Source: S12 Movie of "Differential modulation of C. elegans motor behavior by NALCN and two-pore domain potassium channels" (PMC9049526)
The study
The authors test how two-pore domain potassium channels (the TWK family, which let potassium leak out of cells) and the sodium leak channel NALCN influence body posture and crawling. They make mutants of single twk genes and combine them to look for genetic interactions.

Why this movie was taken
It is one of a set recording single and double mutants. The animal carries loss-of-function (lf) mutations in both twk-40 and twk-17; the caption labels the recording "Forward". In the paper's assays, young adults on agar plates with a thin bacterial lawn are touched gently on the tail with a worm pick to trigger forward movement, and body bends are counted. Whether the touch itself is included in this clip is not stated. One worm is seen in a single panel by plain light microscopy, with no fluorescent marker. Head and tail are not labelled. No clock or scale bar is shown; frame interval and playback speed are not given.

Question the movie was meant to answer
What are the body posture and forward crawling of a worm lacking both twk-40 and twk-17 function like?

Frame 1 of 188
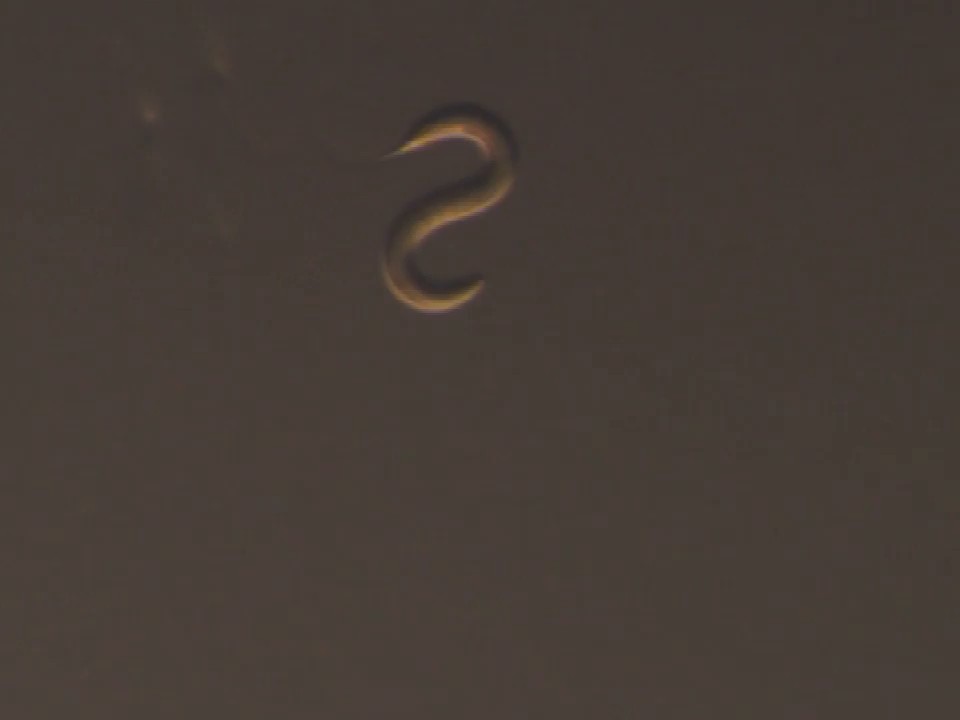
The nematode crawls by sending alternating dorsal and ventral bends along its body. Body-wall muscles contract on one side when cholinergic motor neurons excite them, while GABAergic neurons relax the opposite side. During forward crawling, the AVB interneurons and B-type motor neurons carry bends from head to tail, and the AVA/A-type system drives reversals. Potassium leaking out through TWK channels holds such excitable cells near rest, opposing the inward sodium leak through NALCN. This recording asks what happens to posture and forward crawling when twk-40 and twk-17 function are both lost. If these channels normally restrain motor-circuit cells, those cells would probably be more excitable, although the movie measures behaviour, not voltage.

The worm is now holding a deep S, with two strong bends in opposite directions. Each turns the body through roughly 210°, back almost on itself, so muscle tone alternates between sides along its length. In the study's companion recordings, a wild-type worm turns only about 70–110° per bend, while a twk-40(lf) single mutant also bends deeply. This posture fits the latter, but one frame cannot separate it from a momentary sharp turn. The end drawn out to a fine whip is probably the tail, making the blunter, curled end the head. Whether the worm is advancing cannot yet be judged.

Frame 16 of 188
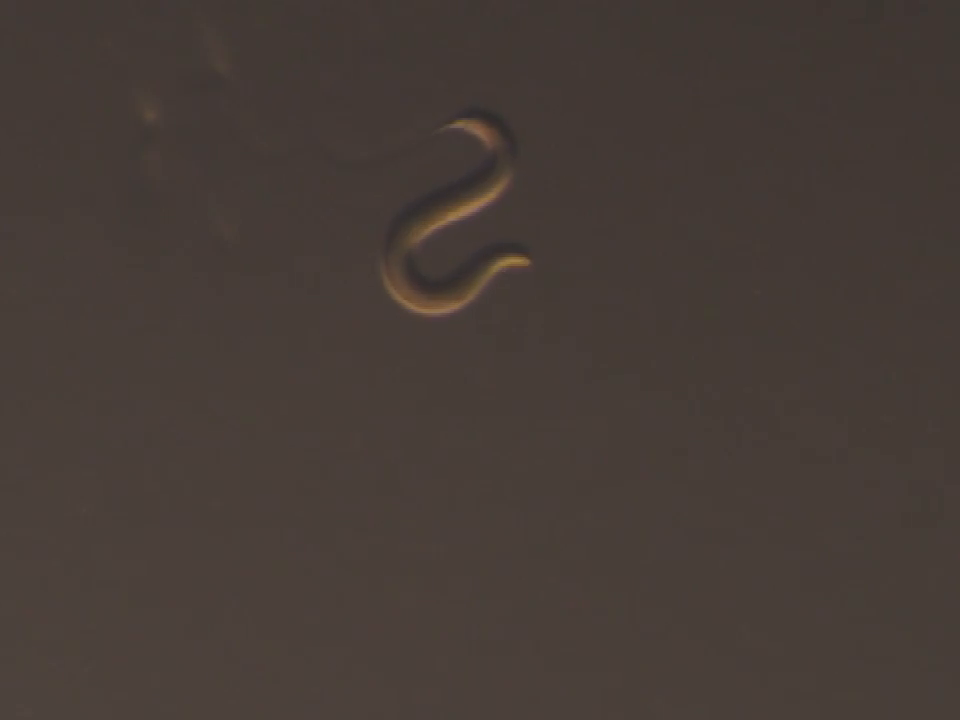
The worm is crawling forward: its blunt end pushes ahead while the tapered end draws in along the path the body has already taken. This supports the earlier head and tail assignment and fits the "Forward" caption. The faint line now left behind the tail is a track in the lawn or agar, so part of the "fine whip" I described was probably this groove.

The two deep bends stay almost fixed on the plate as the body slides through them. Relative to the body they are therefore travelling tailward, with little slip, so muscle contraction is being turned into thrust. The head first carries its curl further inward, then swings the opposite way and starts a new bend; the stillness before that is a repeated opening image, not a pause by the worm. Head motor neurons probably switched which side's muscles they excite, while B-type neurons, which in other work sense bending of the segment ahead (PMC8560089), pass the older bends back. Losing both channels has not blocked forward propulsion here, and curvature remains deep.

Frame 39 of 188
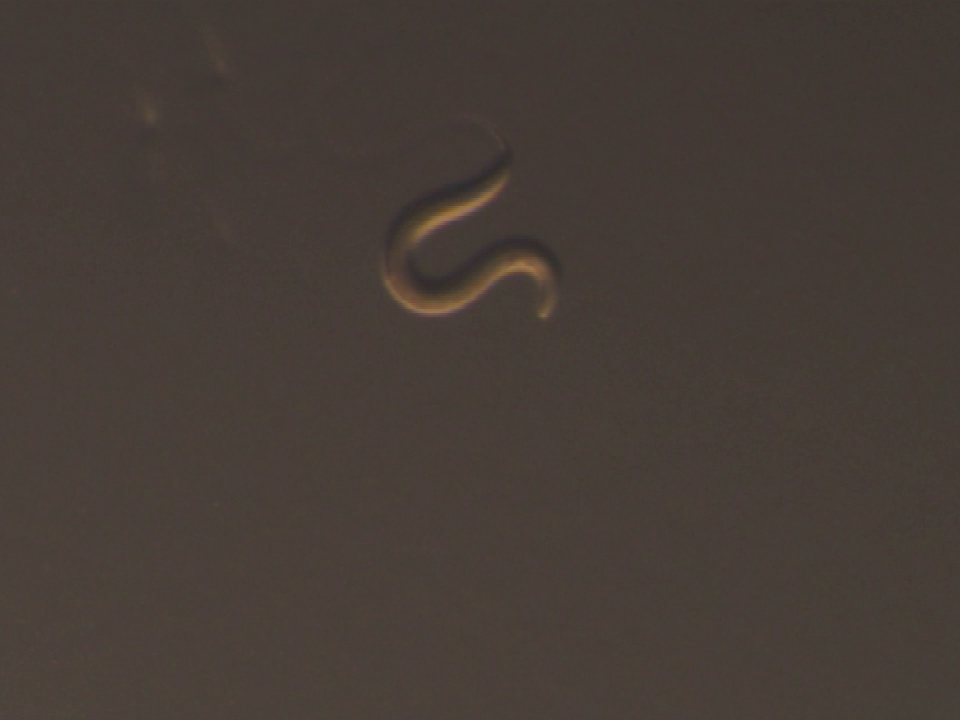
The worm is building its next body bend at the head while the oldest bend runs off the tail. Over the first part of the interval the head tip turns but the body barely advances. The anterior then pushes out and curls into a deep hook, as the tail slides around the rear bend and leaves only a groove. The middle bend stays fixed on the plate, so head advance and tail withdrawal remain coupled.

The new head bend turns the same way as the one leaving the tail, so roughly one full wave of alternating dorsal and ventral muscle activity fits along the body. Head motor neurons are probably sustaining contraction on one side as B-type neurons carry the older bend back. A second deep bend forming anew makes a momentary sharp turn less likely and supports a persistently high bending amplitude. The slow-then-faster advance could reflect uneven motor drive, but without wild-type or single-mutant worms it cannot be assigned to either channel.

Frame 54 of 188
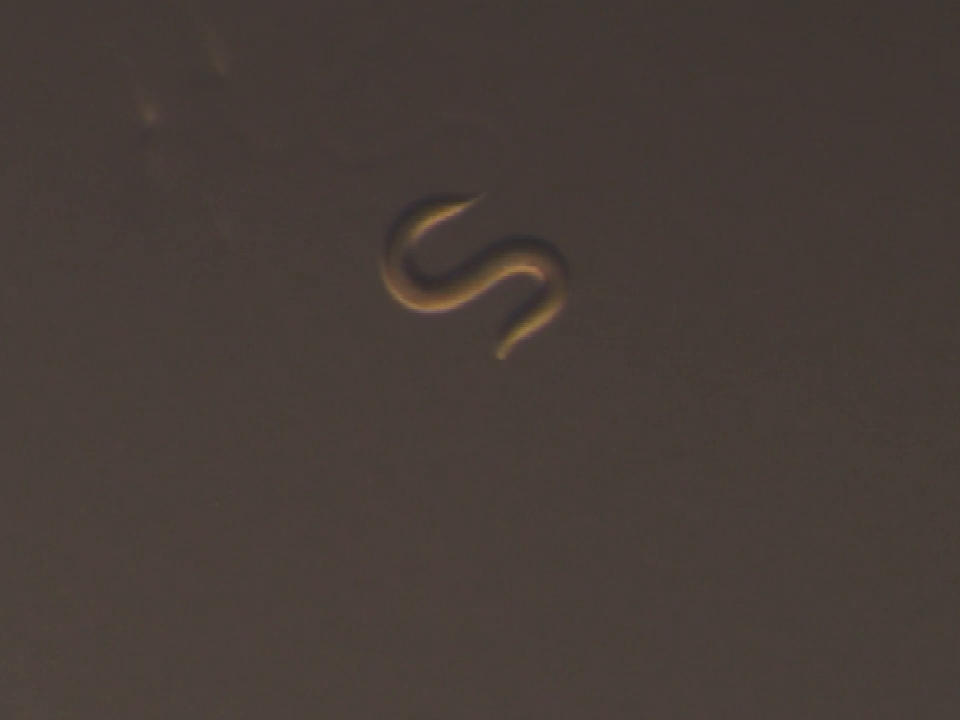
The worm completes its ventral-or-dorsal head bend, then begins to reverse it. At first, the head tip curls further inward until the anterior folds back alongside the body just behind it. It then straightens and swings outward, so the tip now shows a slight bend the other way. Muscles on the newly contracting side of the head are probably taking over as the opposite side relaxes, perhaps through the SMD and RMD head motor neurons, which control head bending in other work (for SMDD, PMC6010301).

The body keeps sliding through two nearly stationary bends while the tail withdraws at a fairly steady rate. This smoother advance weakens the suggestion of persistently uneven motor drive. The newer bend has deepened behind the head rather than stalling at the tip, so curvature is being handed back along the body. Wave initiation and propagation therefore remain coupled in the double mutant, even at high bend amplitude. Excess excitability could help sustain these deep bends, but that remains an inference.

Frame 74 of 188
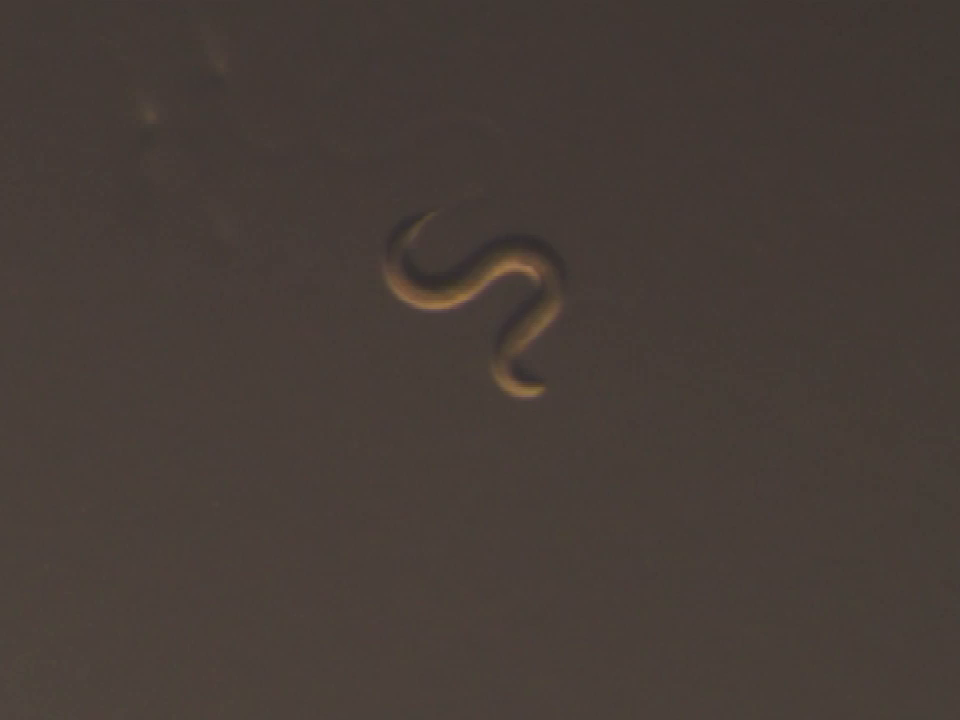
The worm turns its head reversal into a full bend toward the opposite side. The head tip at first advances only a little, with a slight kink, then the head curls into a tight hook while the tail shortens its stretch around the rear bend. The hook takes in more of the anterior body as it grows, so this is the start of a locomotor bend rather than only a brief foraging flick of the nose. Neck muscles are probably being recruited on the same side, as relaxation on the other side lets the curve deepen.

The previous head bend now lies farther back along the body, though it has barely moved on the plate, which again indicates low-slip propagation. The new bend repeats the direction of the one nearing the tail, completing the alternation half a cycle after the opposite head hook. Both dorsal and ventral sides can therefore generate deep head bends, arguing against a fixed one-sided coil in this double mutant.

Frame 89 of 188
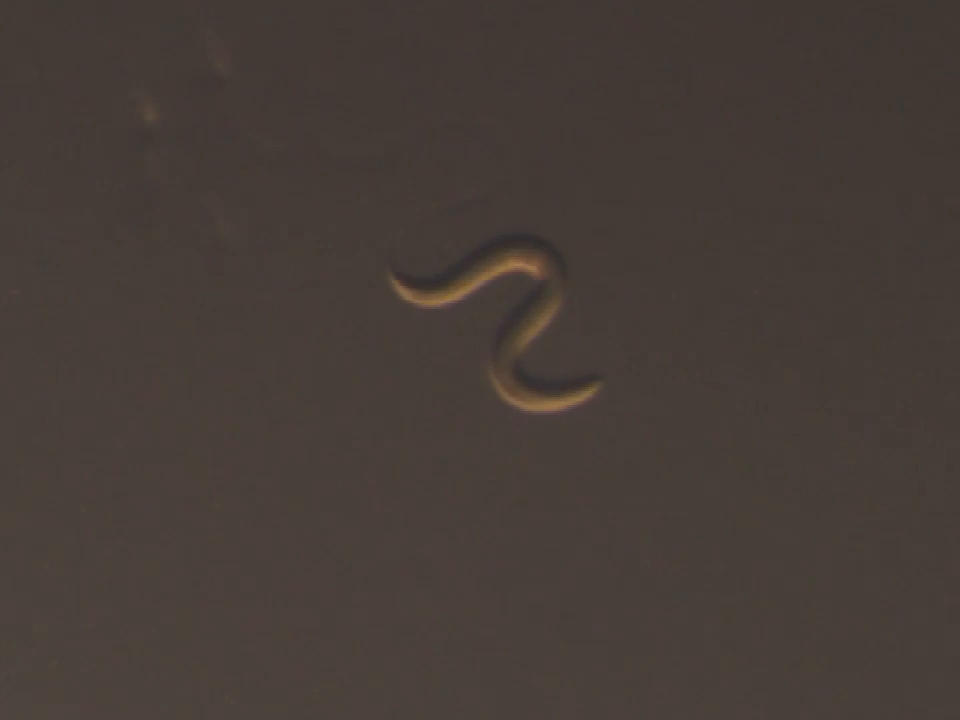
The worm is turning the tight head hook into a broader forward-travelling bend. As the anterior body feeds through, the strongest curvature stays almost fixed on the plate, so it now sits in the neck region while the head ahead of it straightens. Neck muscles probably keep contracting on the inside of the bend as drive to the head muscles eases. The head has not yet bent clearly toward the opposite side.

The tail meanwhile slides around most of the rear bend, shortening its stretch about as much as the head advances. The middle bend barely shifts or relaxes, showing that deep curvature persists along the trunk while the body slips through it.

Unlike the previous head bend, this one opens before the head folds back alongside the body. That could reflect dorsal–ventral bias or simple steering, and one pair of bends cannot tell which. Deep bending in this double mutant therefore remains compatible with continuous forward propulsion, with no reversal here.

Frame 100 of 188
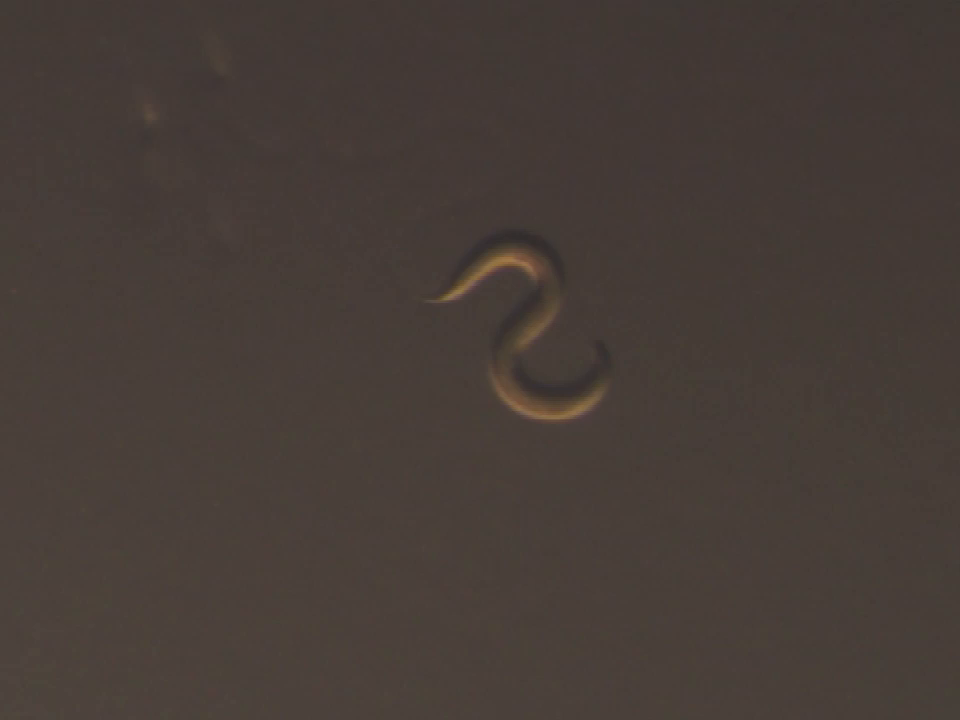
The worm prolongs its current head bend instead of switching sides. The head tip pushes forward and turns steadily further inward, ending in a small hook, so the anterior now forms a broad, nearly semicircular curve. Muscles on the inner side of the head have probably been driven again, or never fully relaxed. The straightening I described was therefore a brief easing within one bend, which weakens the contrast I drew with the previous head bend.

At the other end, the oldest bend runs off the tail, leaving the tail almost straight as it is drawn forward along its path. The trunk bend stays nearly fixed on the plate and tightly curved, so the body still advances with little slip, and no reversal appears. The worm returns to a deep S of two opposite bends, close to its opening posture. That recurrence supports high bend amplitude as a feature of its crawling, though lengthened head-muscle drive in this mutant remains a guess.

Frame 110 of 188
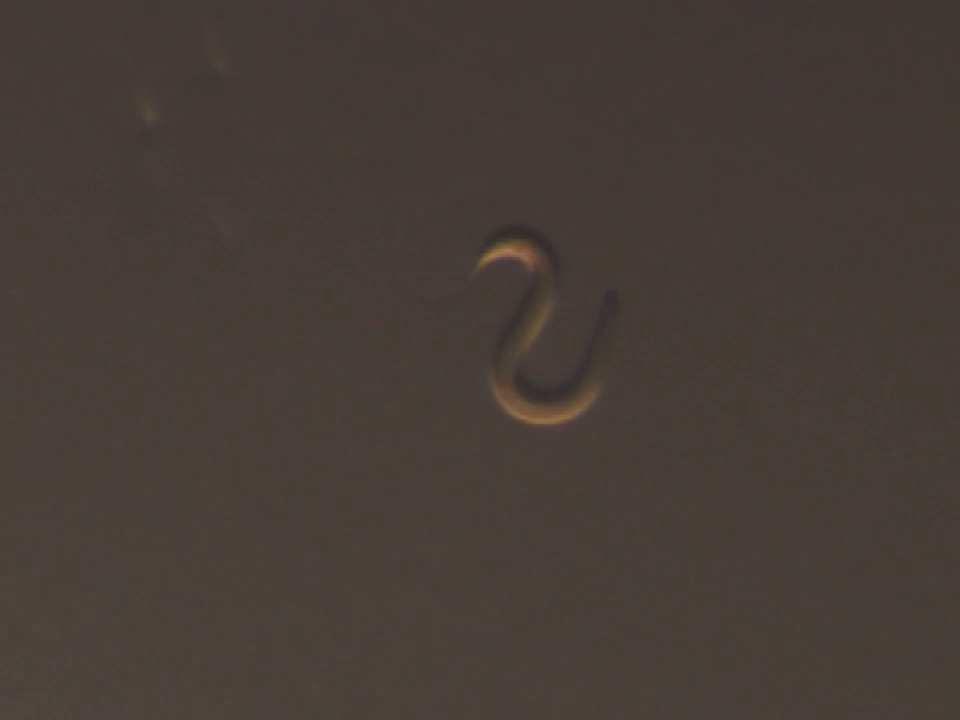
The worm ends its prolonged head bend and begins releasing it. At first the tip curls slightly further inward while the body barely advances. The head then uncurls and reaches forward until it is almost straight, with at most a slight outward tilt at the tip. Muscles on the inner side of the head are probably relaxing as drive builds on the opposite side, but a new opposite bend has not yet formed.

The neck curvature now lies behind the head as a deep U, and the tail is drawn forward around the rear bend as the head extends. Head and tail therefore still move together with little slip. The short hold followed by faster advance resembles the earlier slow start, so uneven progress may accompany some head-bend switches, perhaps because a strongly contracted head delays forward extension. Without controls, it cannot be tied to loss of these channels. Both deep trunk bends persist, and no reversal occurs.

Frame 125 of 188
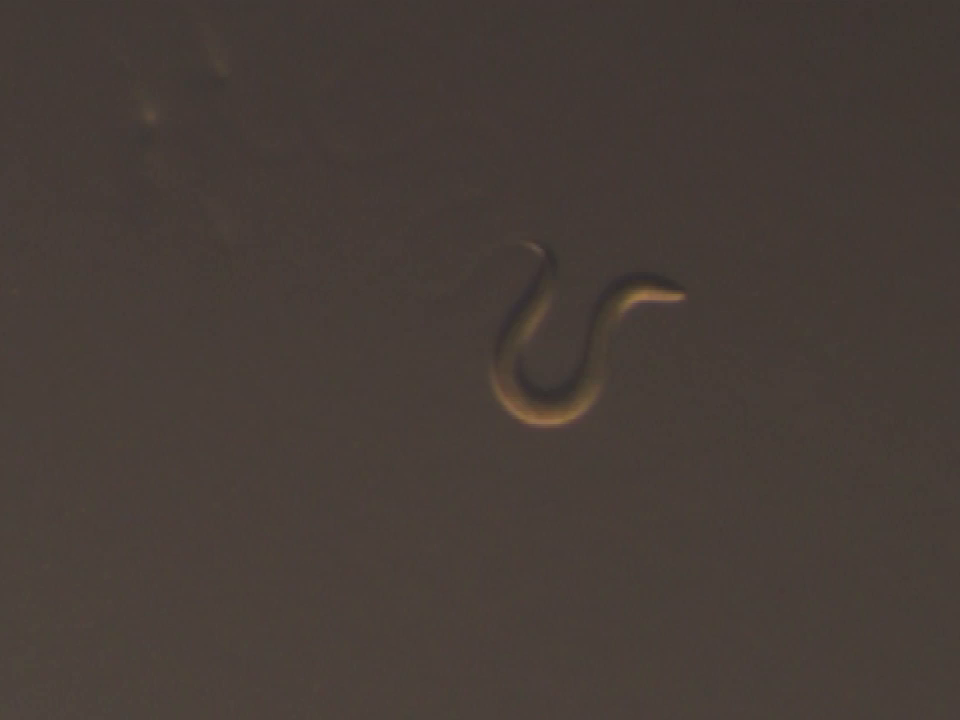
The worm completes the switch to the opposite head bend, so the slight outward tilt I noted was probably the start of it. The head barely moves at first, then pushes outward and turns progressively until it lies roughly at right angles to the body behind. Muscles on the newly inner side have probably taken over, first near the tip and then in the neck. The strongest new curvature already sits behind a fairly straight head.

The deep trunk U stays fixed and undiminished as the body slides through it, and the tail has passed around most of the rear bend, leaving only a short hook. The new bend has the same sense as that departing one, so about one wave again spans the body. The prolonged head bend therefore delayed alternation at most, without blocking it. The new bend is still shallower than earlier head hooks, but may be unfinished. Forward thrust continues without reversal.

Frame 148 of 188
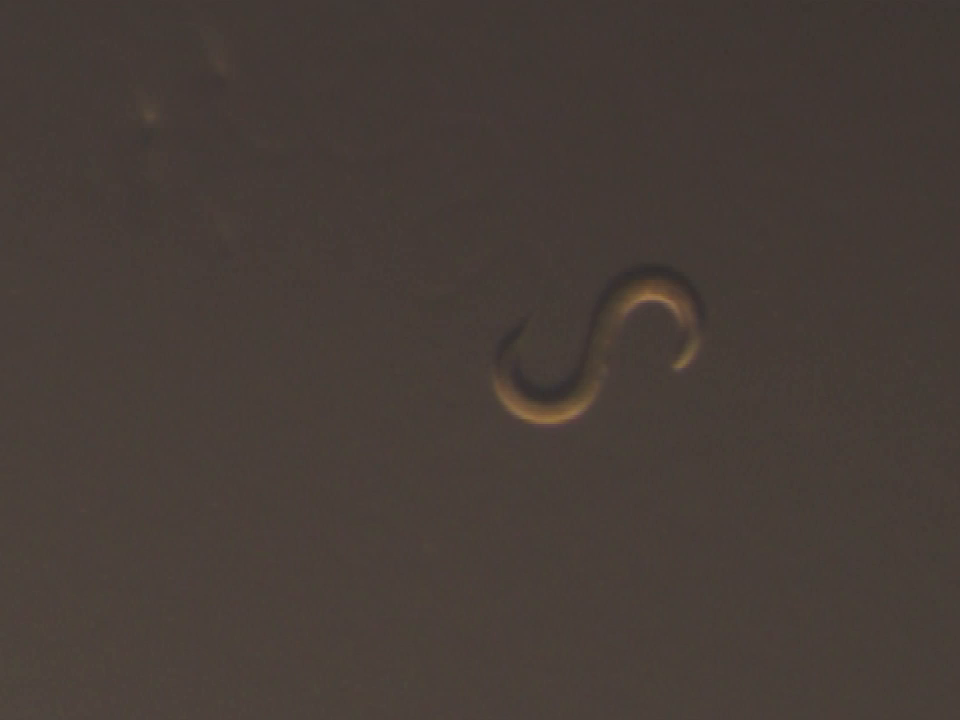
The worm deepens its new head bend into a full hook, so the shallow curve in my last note was simply unfinished. The head tip first tilts briefly toward the opposite side as the head pushes forward, then straightens and curls steadily inward until the anterior forms an arch of more than a half circle. Inner-side muscles of the neck and then the head have probably been recruited together. The passing counter-tilt may be a foraging movement of the nose, which is controlled partly apart from the neck, superimposed on the slower locomotor bend.

The tail runs out of its last hook fairly quickly, then barely moves as the head begins to curl, and resumes slowly. Advance therefore slows again while the head bends hard, as in earlier cycles, perhaps because head bending changes direction more than it adds forward travel. The trunk U stays deep and fixed, and the deep S returns without reversal. Both sides thus still alternate at high amplitude in this double mutant.

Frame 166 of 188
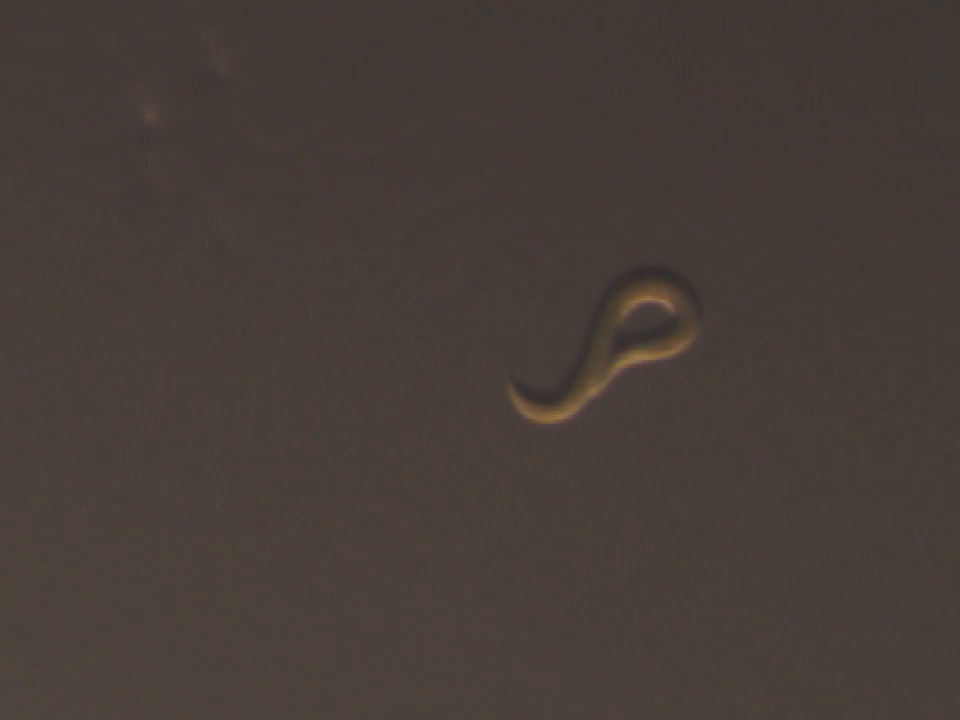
The worm carries its head bend past a hook into a closed loop, still driving forward. The tip swings steadily inward as the neck muscles on the inner side probably keep contracting. Body feeding through the bend pushes the head across the gap until it meets the worm's own trunk. From that contact, the head turns slightly the opposite way and slides along the trunk toward the tail. The trunk may simply deflect it, helped by the surface film, or the opposite-side head muscles may already be starting the next bend; the frames cannot separate these.

The tail keeps withdrawing around the rear bend as the head advances, so thrust continues with low slip. The loop resembles an omega turn, which in other work often follows a reversal and was rarely seen without one during acid avoidance (PMC4653917). None precedes it in this clip. Head contact with the trunk has not triggered backing either. Deep bending in this double mutant can therefore fold its path back on itself without stopping forward propulsion.

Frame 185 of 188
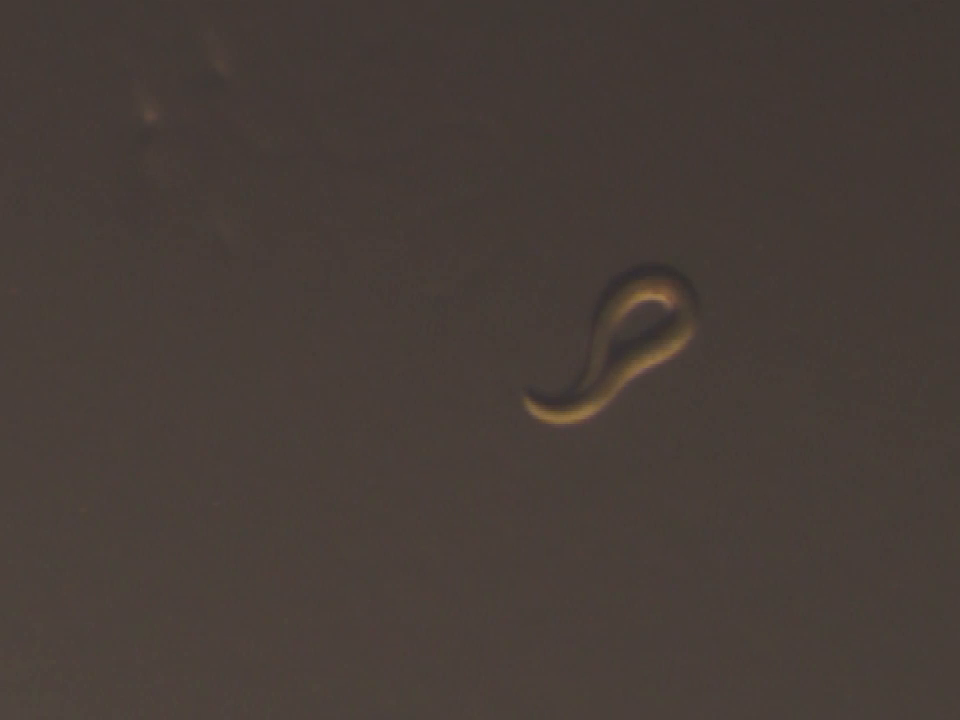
The worm keeps crawling forward through its own loop, so the hooked free end is now the head and no longer the tail. The head slides along the outer side of the trunk while the tail draws in beside it. The two tips pass each other, and the head then continues alone as the thin tail slips away along the inner side of the head's curve, toward the loop. The bend at the top of the loop barely moves, so low-slip propulsion continues without reversal.

The slight opposite turn after contact did not grow into a full bend. The head follows the curve the tail had occupied, then curls again in the same sense as the loop. This favours guidance by the body, surface film or groove over an opposite head bend, although weak opposite muscle drive remains possible. Neck muscles on the loop's inner side are probably being driven again. Full side-to-side alternation lapses while the head touches the body, but thrust does not. Contact may be the cause, so this departure cannot be credited to the channel mutations alone.

